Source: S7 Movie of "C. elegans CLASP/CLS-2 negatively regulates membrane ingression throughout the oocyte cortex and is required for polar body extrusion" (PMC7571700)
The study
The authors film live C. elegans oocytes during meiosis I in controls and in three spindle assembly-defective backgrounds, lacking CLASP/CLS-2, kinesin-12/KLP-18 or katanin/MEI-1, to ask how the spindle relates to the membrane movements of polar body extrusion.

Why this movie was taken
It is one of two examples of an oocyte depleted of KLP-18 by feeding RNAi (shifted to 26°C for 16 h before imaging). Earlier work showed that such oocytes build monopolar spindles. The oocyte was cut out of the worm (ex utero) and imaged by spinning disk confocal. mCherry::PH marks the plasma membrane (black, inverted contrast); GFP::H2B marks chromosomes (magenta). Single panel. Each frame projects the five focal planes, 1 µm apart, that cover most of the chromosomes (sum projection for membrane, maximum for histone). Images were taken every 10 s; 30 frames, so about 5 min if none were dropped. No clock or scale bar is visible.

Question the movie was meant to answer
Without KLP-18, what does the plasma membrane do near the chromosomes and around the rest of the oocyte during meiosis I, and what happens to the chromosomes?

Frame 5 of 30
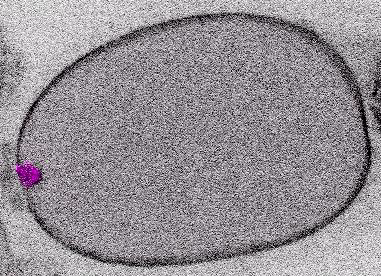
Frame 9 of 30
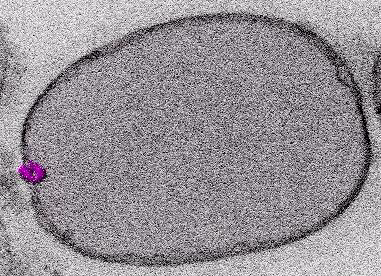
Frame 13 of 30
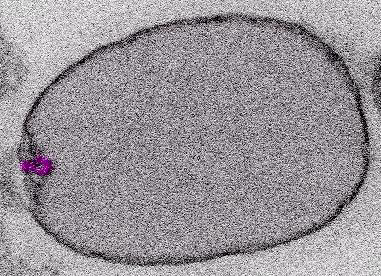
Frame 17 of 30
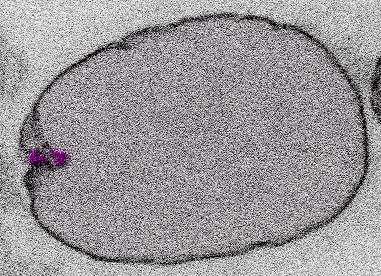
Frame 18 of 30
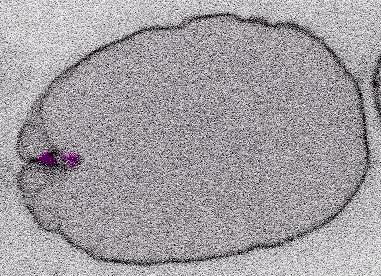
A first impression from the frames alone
Chromatin parts only after the flanking membrane ingresses, and one ring-like group stays intact while a smaller lobe leaves it. Seen: a histone ring with a weak centre (frames 7-10) becomes a small outer lobe plus a larger, still hollow inner ring (frames 11-15). The neck breaks by about frame 16. The flanks already draw inward while the lobes are joined, and the outer end hardly moves at first. Background knowledge: KLP-18 loss was earlier found to give monopolar spindles. Inference: the ingressing ring may mechanically cut or comb a single cluster into two, giving partition without two poles. Residual bipolarity from incomplete RNAi is the main rival.

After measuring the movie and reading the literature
Membrane folds in before one chromosome clump parts
In a worm egg depleted of the motor KLP-18, the chromosomes were still one clump when the membrane beside them began to fold inward and only then parted into an expelled and a retained group, whereas in two normal eggs two groups were already visible before the membrane bent; what pulls the clump apart was not tested.

The test that would settle this, spindle markers filmed with and without ingression, was not made by the authors and cannot be made from these movies. The cause of the parting is therefore untested.

What is seen is an order of events. In this KLP-18-depleted oocyte the flanking membrane bends inward at frame 8 while chromatin is one compact mass. The mass lengthens from frame 10, its neck thins at frames 14-15 and breaks at 16. In two of two control movies two groups are already present at frame 1, before the membrane bends. The other klp-18 membrane movie also parts after furrowing, but by eye, and its already bilobed cluster starts lengthening together with the furrow. The order is thus measured in one oocyte and supported in a second. The two klp-18 myosin movies do not test it. The contrast with controls concerns visible bending only: control myosin rings are reported to assemble before extensive segregation, and much control separation overlaps bending.

Two details fail. The 'intact ring' is horseshoe-like by frames 8-11 and its rim opens in frames 13-16. The outer lobe holds about 40% of displayed signal and is dimmed by dark membrane, so it cannot be called small.

What parts the chromatin? In the paper's figures all ten klp-18 oocytes hold one cluster at time zero. About six end with chromatin on both sides of the membrane, two seem to lose a single mass, and the two that fail never part (thumbnails judged by eye). This variability suits a share-out by the closing ring. Against it, the groups part as fast and as far as in controls, as with a working anaphase spindle, and failure to part might itself cause failed extrusion. A reviewer raised partial RNAi and a late-formed midzone; no pole or midzone marker was filmed. I rate the two causes equal, about 40% each.

The authors already propose furrows pushing chromosomes apart in cls-2 oocytes. For klp-18 they report that segregation never occurred, while their figures show chromatin ending on both sides. Earlier work has klp-18 chromosomes moving in to one pole without forming distinct groups.

Verdict: the order is real in this oocyte, pictured but not described in the source passages and figures I read (Figs 1, 2, 6 and S13 were not opened). Mechanical cutting is a candidate, not a finding.

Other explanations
(1) Late microtubule-driven anaphase, from incomplete RNAi or a midzone built only in anaphase: about 40%, as likely as the first. For: control-like rate, distance and axis; reviewer 2 raised partial RNAi and a late midzone, and no pole or midzone marker was filmed. Against: one cluster at 0 s in 10 of 10 oocytes shown, and no parting in 2 of 2 failed extrusions. The latter is weak: failure to part could itself cause failed extrusion. (2) Ring and microtubules acting together: about 16%. (3) Projection or display artefact, e.g. two groups stacked in depth: about 4%. Against: one group ends outside and one inside, and this recurs in other oocytes. The hollow ring is probably the rosette of chromosomes round a single pole (inference from PMC4481507).

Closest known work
Nearest: PMC7571700 (source, opened in passages and figures): proposes furrow-driven late parting in cls-2 oocytes and pictures klp-18 partition without comment. Left as new: the measured order in one klp-18 oocyte, and applying that idea to klp-18. PMC4481507 (opened, passages): klp-18(RNAi) chromosomes move in to the single pole in anaphase, and extrusion mostly failed with all retained; no membrane, no partition. PMC5614648 (opened, passages): klp-18 chromosomes do not form distinct groups in anaphase; after klp-15/16 loss chromosomes do segregate in anaphase, dependent on SPD-1: basis of the main rival. PMC8963883 (opened, passages): klp-18 chromosomes return to the pole; mini-anaphases only when dynein is also removed. PMC10569601 (searched for klp-18/monopolar: no match).

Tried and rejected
Mass ratio as evidence of unequal sharing: rejected, membrane overlay dims the outer lobe. Automated flank depth in S8: failed, its thick membrane sharpened and moved the baseline, so order there is by eye. Axial peak picking was unstable and replaced by a two-component fit, which means little before lobes exist and is unreliable in S8 after frame 25 and S4 after frame 18. Ring search outside frames 7-15 locked on noise. My first draft counted S15 as repeating the order: withdrawn, since control rings also assemble before extensive segregation.

